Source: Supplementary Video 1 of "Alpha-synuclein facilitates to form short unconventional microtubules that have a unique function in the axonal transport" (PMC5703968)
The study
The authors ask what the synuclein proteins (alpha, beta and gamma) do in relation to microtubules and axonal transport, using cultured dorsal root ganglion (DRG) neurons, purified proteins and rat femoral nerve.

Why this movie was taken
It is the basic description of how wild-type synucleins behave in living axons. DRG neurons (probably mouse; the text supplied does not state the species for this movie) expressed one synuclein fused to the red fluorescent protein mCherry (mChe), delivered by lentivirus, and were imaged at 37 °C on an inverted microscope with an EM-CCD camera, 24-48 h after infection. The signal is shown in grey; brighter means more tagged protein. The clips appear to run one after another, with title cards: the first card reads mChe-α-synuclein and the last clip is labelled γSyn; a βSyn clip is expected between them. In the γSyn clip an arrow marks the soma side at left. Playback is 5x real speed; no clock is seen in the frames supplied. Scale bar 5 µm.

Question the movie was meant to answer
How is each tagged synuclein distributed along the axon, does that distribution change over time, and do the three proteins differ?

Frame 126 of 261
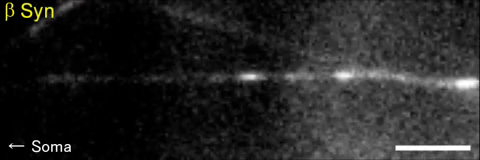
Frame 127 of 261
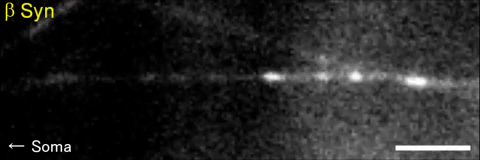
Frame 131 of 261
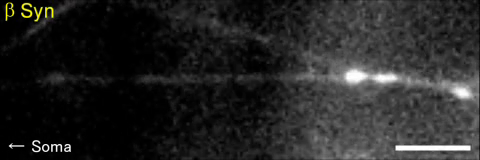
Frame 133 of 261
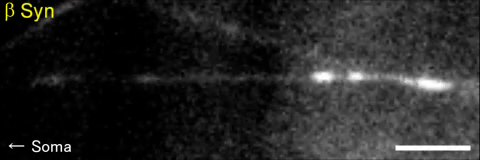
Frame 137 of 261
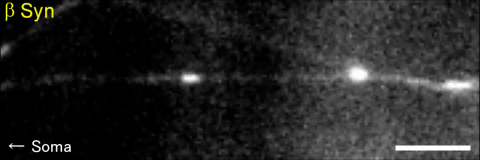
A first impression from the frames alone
The stretch beyond the meeting point may be two axons bundled together, not one axon with a branch. The continuous fill looks stronger distal to the meeting point than proximal to it (for example 139, 141, 149), and the second neurite converges obliquely at that point and is not seen to continue on the other side. At least three spots leave along it. Two axons running side by side distally would explain the brighter fill, cargoes overlapping and then separating, and the apparent choice of route, without any sorting within one axon. The raised background on the distal side could produce part of the brightness difference, and a true branch remains possible.

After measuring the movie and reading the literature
Apparent axon branch is probably two crossing fibres
In the one β-synuclein clip, what looks like an axon with a side branch is probably two separate nerve fibres that lie against each other for about 6-7 µm and then part again, so the clip should not be read as cargo choosing a branch.

Limits first. This is one meeting point in one clip, in one colour. No test available here can show whether the two arms share cytoplasm, and the one blind statistical test I ran, lag correlation between exits and arms, supported a wrong pairing as strongly as the expected one. Physical separation is therefore inferred.

The first reader suspected two axons lying together beyond the meeting point, mainly because the fill is brighter there. The brightness is real. After local background fitting the main neurite carries about 270-330 and the second about 220-245 just before they meet, and the shared stretch 665-800; the profile widens from a sigma of 3.3-3.7 to 4.4-4.8 px. Background climbs too, and the fill has its own gradient, so brightness alone would not settle the matter.

The reader's statement that the second neurite does not continue is wrong. Averaging the clip shows the process splitting again near the right edge. Two peaks 10-12 px apart, with near-equal fill, are resolved, and the upper is as narrow as the main neurite was before the junction. Two processes go in and two come out, after 6-7 µm together. This is the strongest evidence.

Moving spots agree, in small numbers. Both spots that can be followed securely from the lower exit (2 of 2) leave along the second neurite; a fainter third probably does, with a missing link. Two more use the main neurite and the upper exit, but they meet over a parked spot and might have bounced. None of the four usable tracks mixes the pairs, which is not significant alone (p = 0.17). In a steady window one lower-exit spot runs about 0.23 µm from the two main-path spots; the other lower-exit spots show little or no offset from the drifting axis.

I put two separate processes, crossing or briefly adherent, at 0.88. Whether they come from two neurons is not known; both approach from the side marked soma.

The paper does not discuss this. Fig. 2b matches frames 127-132 of the clip and presents one axon; the second neurite lies outside the strip. Supplementary Fig. S3 has no β-synuclein panel but shows forks and meeting neurites in these cultures. The claim of two-way movement is untouched. None of the five other movies opened shows the same geometry.

Zippering and crossing of cultured axons are known (PMC5478281), as are false branch points from fused-looking neurites (PMC4032887). What remains is a caution: route choice should not be read from this clip.

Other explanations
1. One axon with a single true branch (Y), about 0.04. Predicts one process distally; two are resolved. It survives only if the lower exit is an unrelated fibre.
2. One axon with two branch points (or a fused X) and shared cytoplasm, about 0.05. Needs a second branch 6-7 µm on; four unmixed tracks do not exclude it, nor does the unspecific lag test.
3. Fill difference due only to background, focus or display, about 0.03. Background does rise, and a gradient is present, but it does not produce two exits or a width that grows and then narrows.
A varicosity at the parked spot (x about 355) may add to the local fill under any of these.

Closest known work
Nearest: PMC5478281 (Šmít et al., eLife 2017; opened, passages read). Axon shafts in culture adhere into zippered segments or cross: 54% simple zippers, 28% entangled, 18% crossings of 247 vertices; simple and entangled zippers look alike by light microscopy. Same: shafts that run together and part. Differs: olfactory axons, no cargo tracking. 
PMC4032887 (opened, passages read): neurites can appear fused in light microscopy, giving false branch points; static tracing. 
PMC4699001 (search entry only): axon zippering. PMC11234195 (search entry only): cargo turning at a real branch point in C. elegans.
Left as new: only that this published β-synuclein clip is probably such a case, with cargo paths as supporting evidence.

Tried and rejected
Low-threshold peak finding was swamped by noise. Lane offsets pooled over the clip were largely drift; only frames 129-136 are kept. Spot brightness could not tell passing from bouncing because of clipping. Fill additivity is not used as a strict test, since fill has its own gradient. Blind lag correlation of exits with arms was run and was not specific. R0 was demoted from secure to probable after viewing frames 121-130.

